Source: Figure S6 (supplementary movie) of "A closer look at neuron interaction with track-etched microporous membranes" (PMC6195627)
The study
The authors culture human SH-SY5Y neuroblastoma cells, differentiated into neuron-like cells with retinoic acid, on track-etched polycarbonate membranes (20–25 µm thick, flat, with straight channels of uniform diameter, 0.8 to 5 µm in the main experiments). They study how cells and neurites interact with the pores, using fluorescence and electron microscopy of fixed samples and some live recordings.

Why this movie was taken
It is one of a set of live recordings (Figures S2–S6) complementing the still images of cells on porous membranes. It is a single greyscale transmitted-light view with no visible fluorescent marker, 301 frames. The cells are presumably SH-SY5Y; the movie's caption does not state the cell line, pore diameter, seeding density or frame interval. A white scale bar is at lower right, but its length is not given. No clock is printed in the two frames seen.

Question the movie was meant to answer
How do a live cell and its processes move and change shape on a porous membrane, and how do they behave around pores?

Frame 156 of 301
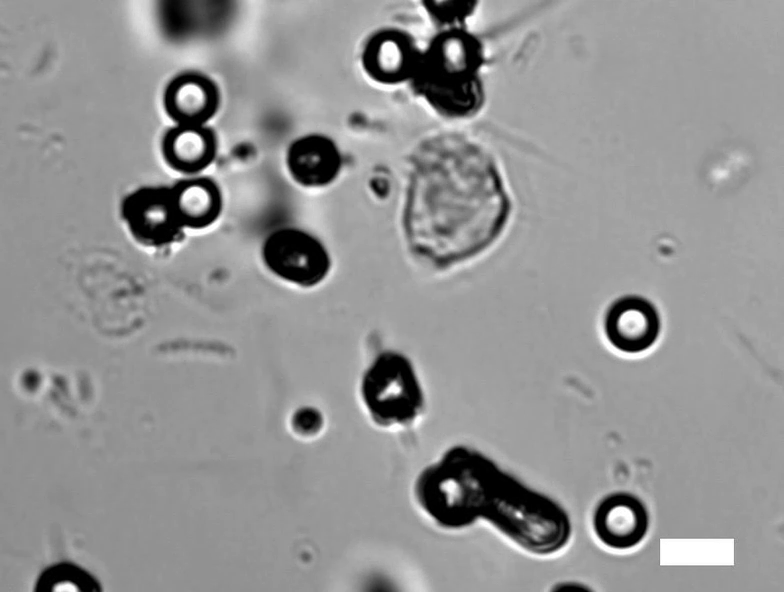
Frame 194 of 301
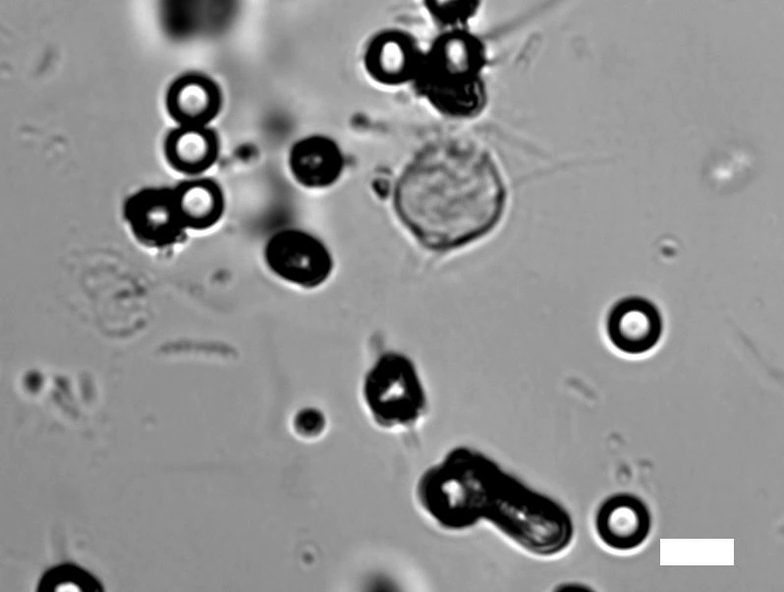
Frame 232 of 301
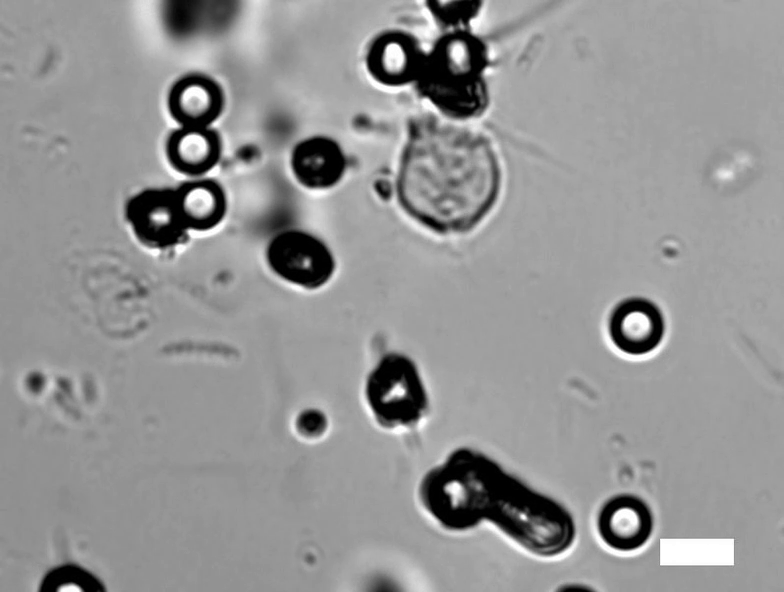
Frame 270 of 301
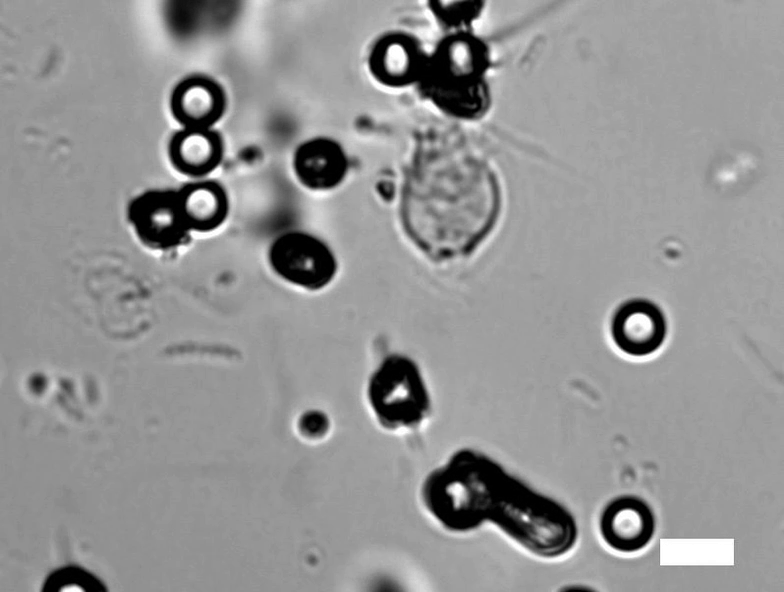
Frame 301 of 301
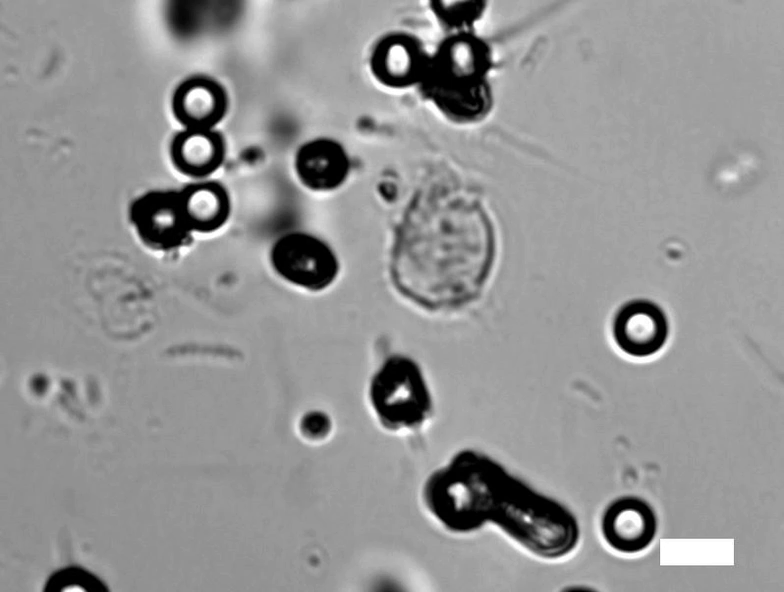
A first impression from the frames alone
The rear pole makes repeated failed protrusions before it becomes the new front. Seen: the smooth rear grows ragged tips or short strands around frames 181-215, tapers again near 223, closes by about 232-241, reopens near 249, then advances from about 258 to 301 with the soma following. A similar ragged point at 146-156 was withdrawn by 163-172. Inference: the reversal may be the last of several attempts in a competition between two poles, not a single switch triggered by touching the pores. A rear that is intermittently excitable while still trailing would argue against simple pore avoidance. Alternatives: the early strands are retraction fibres, or the final advance is cytoplasm pushed by contraction at the pore end.

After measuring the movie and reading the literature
Cell's back end protrudes before it turns round
In one filmed neuron-like cell near a cluster of holes, the trailing end put out short protrusions twice before that end became the new front; only the second of these is clearly new outward growth, and why it happened is untested.

Tests this idea needs but lacks: a pore-free baseline, many cells, actin or Rho-family reporters, and front speed, which the dark pores hide. What follows is one cell.

The cell leaves one pore, climbs towards a merged group, stops and comes back. I removed smooth drift and checked focus, duplicates and continuity. A jump at frame 155 is confined to the cell: its lateral process and rear strands let go together and the body recoils.

Two rear episodes precede the reversal, one of them clean. In the first, about 141-154, a flickering fan of strands appears. It is ambiguous: an old tail fibre lay on the same line, the margin moved out less than 1 µm before the recoil, and the rim-aligned measure crosses threshold in only 29% of frames at 148-154. In the second, the pole is smooth at 156-188; strands arise at 190-199 and widen into a small lamella whose edge travels outward by nearly 2 µm, by eye on the kymograph, while the body behind it retreats. Rim-aligned texture rises from 8.9 to 13-15; the flank stays at 5-8. Uncovered retraction fibres would not move outward.

What follows is uncertain. By number the rear is below threshold throughout 227-257, although a faint tongue remains by eye. So neither continuous activity nor a closing and reopening at 232-249 is established. The margin is still at 221-240, creeps out, then advances in steps from about 266, covering about 10 µm.

Of three companion movies, one (S3) shows a similar order by eye: a far-side process grows while the front is at pores, retracts, and new far-side protrusions precede departure. S5 does not show it. S4 was not scorable.

The paper says the cell meets pores and changes direction; the rear episodes are not mentioned in what I read. The behaviour itself is known: transient lamellipodia appear all round and a stabilised one takes the lead (PMC3914813); cells stopped at a boundary repolarise from the free edge (PMC7153896); transient protrusions precede turns (PMC5863766). What is left is one timed example at a pore cluster.

The argument against pore avoidance is not established. The front is at the pore halo from about 148-160, before the clean episode, so a contact-evoked response fits as well as spontaneous competition.

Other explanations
1) Retraction fibres or old tail: about 10% for episode 2, about 50% for episode 1. For: a real trailing fibre at 110-136 on the episode 1 line. Against for episode 2: clean rear at 156-188, strands arise anew, lamella edge moves outward and slides along the pole.
2) Pore contact evokes far-side protrusion (about 40%, compatible with the best fit). For: authors' reading; S3 order; the front is at the pore halo from about 148-160 by eye, before episode 2. Against: about 50 frames pass between episode 2 and reversal; episode 1 starts about when or just before contact. Not decidable in one cell.
3) Contraction or recoil pushes cytoplasm out: shown for the jump at 155 as recoil; about 20-25% for the stepwise advance at 266-275. Against: fine strands precede the advance.
4) Halo, focus or drift: <3% for episode 2 (flat focus, corrected drift, quiet flank).

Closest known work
Nearest: PMC3914813 (opened): lamellipodia repeatedly appear and retract in all directions, and one that is stabilised can take over the lead and set the direction. This already states the general behaviour; it is a modelling paper without pores or SH-SY5Y cells. Left as new: only one timed example, at a pore cluster, in one neuroblastoma cell.
PMC7153896 (opened): cells on microlanes stop at a boundary, the rear goes on moving then stalls, and a new lamellipodium forms at the free edge. Same order for the final reversal; early failed rear protrusions not in the passages read.
PMC5863766 (opened): Dictyostelium makes transient, de-localised protrusions and retractions before reverse or lateral turns. Same kind, chemical cue.
PMC7380942 (opened): GTPase waves reaching the rear; a mechanism lead only.
PMC5482063 (abstract only): local front activation gives local retraction and distal protrusions; supports rival 2.

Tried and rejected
Splice at 155: rejected. First halo tracking wandered to a small pore and was dropped. First texture measure was biased by rim gaps (low or missing at 211-229) and replaced by a fitted rim. In a check the flank before 155 and at 181 is contaminated by the right-hand process (32-43% above threshold at 113-147), so the flank is no control for episode 1. Outer-bright-edge tracking followed the optical ring and was not used; it therefore gave no independent confirmation of the 13 px outward movement. Changed-pixel counts are confounded by halo movement. Earlier version of this report credited episode 1 with 1.5 µm of outward margin movement; most of that was the recoil. Not run: front speed and front-rear coincidence (pores hide the front), a quantitative measure in S3-S5, pore-free controls, reporters.

